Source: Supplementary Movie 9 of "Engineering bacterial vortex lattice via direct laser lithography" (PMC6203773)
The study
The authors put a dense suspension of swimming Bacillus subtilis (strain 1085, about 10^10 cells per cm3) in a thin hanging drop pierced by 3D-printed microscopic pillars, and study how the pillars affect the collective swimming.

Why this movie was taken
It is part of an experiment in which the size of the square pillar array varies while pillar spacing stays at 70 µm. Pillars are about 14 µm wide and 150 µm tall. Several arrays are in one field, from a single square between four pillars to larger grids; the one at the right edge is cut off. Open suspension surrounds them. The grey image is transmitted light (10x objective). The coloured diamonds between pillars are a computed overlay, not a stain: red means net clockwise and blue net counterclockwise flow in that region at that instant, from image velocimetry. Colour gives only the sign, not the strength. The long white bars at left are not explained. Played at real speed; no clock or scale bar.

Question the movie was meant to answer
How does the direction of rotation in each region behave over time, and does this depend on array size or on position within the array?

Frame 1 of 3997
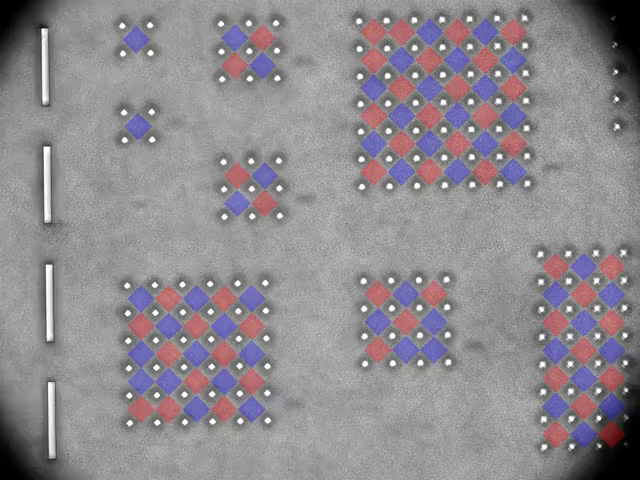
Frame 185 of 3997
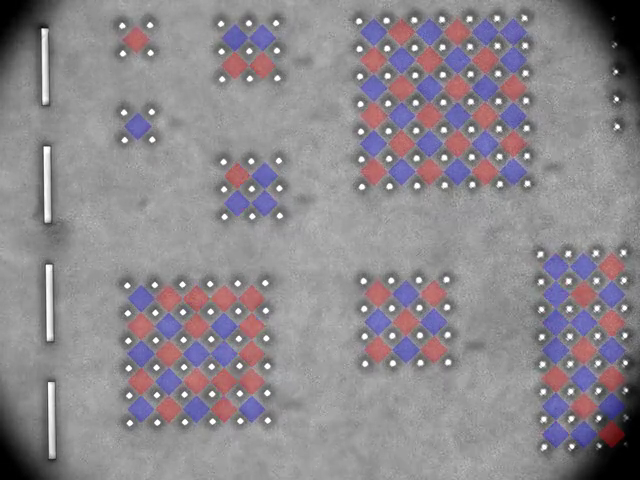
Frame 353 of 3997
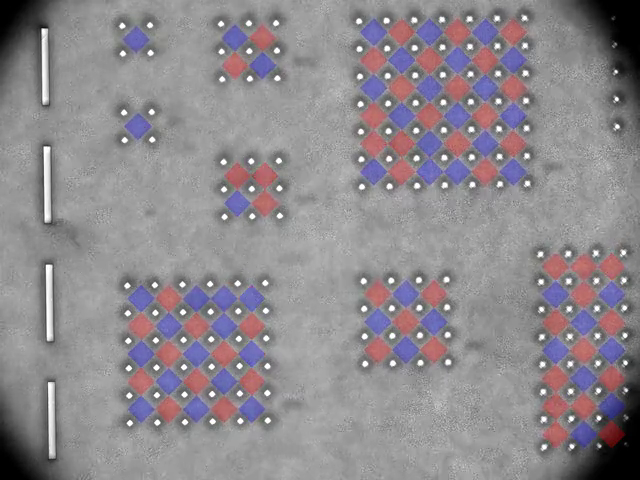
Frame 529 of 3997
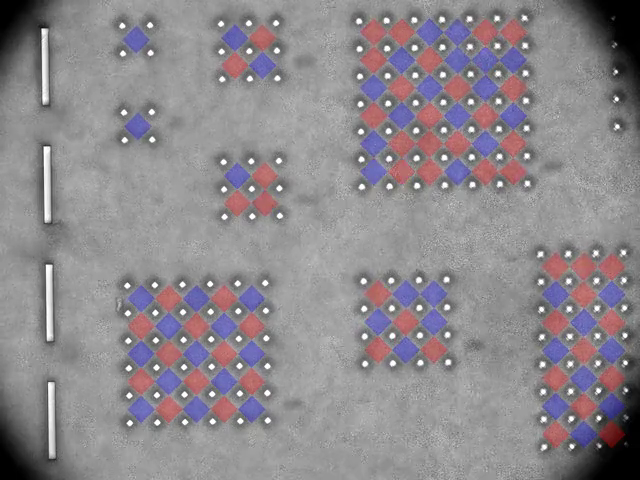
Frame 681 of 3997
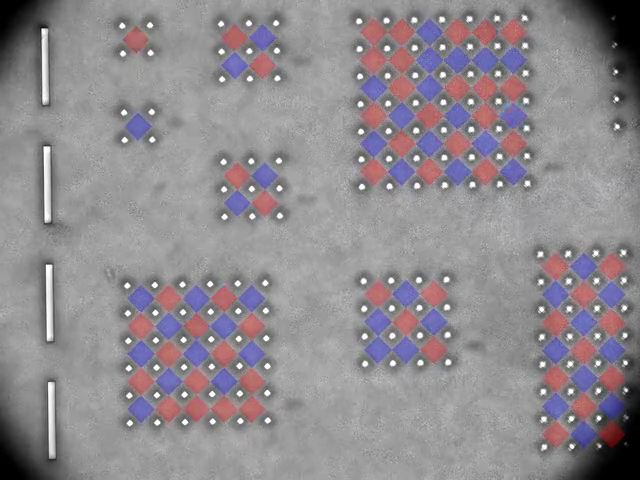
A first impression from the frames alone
Each larger lattice ends in the alternating phase in which it began. Seen: despite many reversals, up to 13 of 36 vortices in the 6×6, every larger lattice finishes in its starting phase. Inference: either collective coupling keeps a memory in the surviving vortices, or small fixed irregularities favour one phase. The two phases should be equivalent in a perfect even-sided lattice. A companion recording mostly showed the same phases in the same places, but its 6×6 lost phase, so the two explanations remain open.

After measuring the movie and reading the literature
Vortex lattices simply keep their phase
In this two-minute recording all four larger grids of bacterial whirlpools end in the alternating pattern they began with, but three of the four never lost it, as expected from whirlpools that steady their neighbours, and nothing seen requires the pillars to prefer one pattern.

The test that would separate memory from pinning, refilling the same pillars many times, cannot be run on these films. What can be tested is whether pinning is needed. It is not.

A dense swarm of Bacillus subtilis between pillars forms whirlpools that alternate in direction like a chessboard, which can be laid in two ways. The first reader saw that every larger grid ended in the layout in which it began. That is right for 4 of 4 grids, and the worst moment of the 6x6 is indeed 13 of 36 reversed. The colours are genuine in the larger grids: flow I recomputed agrees with nearly all of the stronger vortices, though less well in the smallest arrays.

But 3 of 4 grids never lost their layout, so there was nothing to return to. Only the 3x3 briefly passed through the opposite majority. A vortex with four favourable neighbours almost never flips. A symmetric model with coupling and under a second of history, fitted to other arrays, holds the layout throughout in 100% of runs for the held-out 6x6, 91% for the 5x5 and 87% for the cut 7x7. For the 3x3 it does so in only 21%, ending in the first layout in 68%. A model with no history at all fails, so brief persistence of each whirlpool matters; its physical basis is untested.

The other film of this chip was made first, and there only 1 of 5 larger grids held throughout. The 7x7 began as mixed domains and settled; the 6x6 dissolved and partly inverted, with up to 15 of 16 interior whirlpools reversed at once. It was back in its first layout in the main film. Five of six shared arrays have the same mean layout in both films, and site residuals correlate weakly. These are the points in favour of pinning. Chance gives five or more of six 11% of the time, no refill between films is described, and one 2x2 changed preference. Lone squares favour counterclockwise (2 of 2, one film), unexplained. In the large-array film 5 of 5 arrays keep their layout for 61 s.

The paper already says the two layouts are equivalent, that switching is hardly observable, that single vortices flip and return, and that persistence grows with neighbours; its reply to referees attributes the layout to initial conditions. The finding is therefore ordinary. The loose end is the earlier 6x6, whose interior flips although the text says flips stay near the border; the supplement plots its weak order without comment in the passages I read.

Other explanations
1. Fixed irregularities of pillars or drop favour one phase (about 10%). The decisive test (repeated refilling, or rotating the chip) cannot be run on these films. For: 5 of 6 arrays seen in both recordings have the same mean phase; site residuals correlate between recordings (rho 0.34, p = 0.0025, 77 non-independent sites); 6x6 is back in + in the second film; the Movie I 5x5 was steadier than modelled. Against: 5 of 6 or better has an 11% chance probability; the films are successive and no refill is described; 5x5 and 7x7 start the second film as they ended the first (100% and 90% of sites); no single array shows a significant residual correlation; 2x2A prefers opposite phases in the two films (-0.42, +0.73).
2. Local or handed bias. 2 of 2 isolated squares run counterclockwise, 80% and 72% of the time (dwell p = 0.003, 0.010), but their colours agree with my flow in only 81% and 71% of samples, and they are in one film only. Open suspension had no net curl (0.05 +/- 0.10 per s, one patch, 10 s) and odd arrays choose opposite senses at their corners. Cause untested.
3. Overlay artefact: excluded for the larger arrays.
4. Chance endpoint: plausible for 3x3 and the 2x2 arrays.

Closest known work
PMC6203773 (source, opened in passages) is the nearest: same data, two equivalent phases, rare whole-lattice switching, persistence growing with neighbours. What is left beyond it is bookkeeping: the phase in each array across two recordings, a sufficiency test, and one Movie I exception.
PMC11929451 (Nishiguchi 2025, opened by keyword passages): vortex reversals in isolated wells of swimming bacteria; no lattice phase memory in those passages.
PMC4742889 and PMC8463610: search openings only; simulated active vortex lattices, no pillar phase memory there.
PMC4869837 (Wioland 2016): not in the open collection, so unread. Reinken 2020 on obstacle arrays: seen only in a reference list, unread.

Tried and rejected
- One-step kinetic model from signs alone: loses order too fast, replaced by history models.
- Site-residual test for pinning: overall rho 0.34, no array significant alone, so it may mostly reflect shared array phase.
- Continuity across the two films: 5x5 100%, 7x7 90%, 3x3 78%, 2x2B 75%, 2x2A 50%, 6x6 39% of sites; the gap length is unknown.
- Swimming speed as cause of better order in the main film: open-region rms 54 vs 58 um/s in the first 10 s only; too close and too short to decide.
- Dwell asymmetry as evidence of bias: significant for 2x2A and 2x2B in the main film (p = 0.013, 0.009), not in Movie I (p = 0.18, 0.095), and 2x2A changes sign.
- The 130 um array in Supp. Movie 2 was mis-indexed; not relied on.

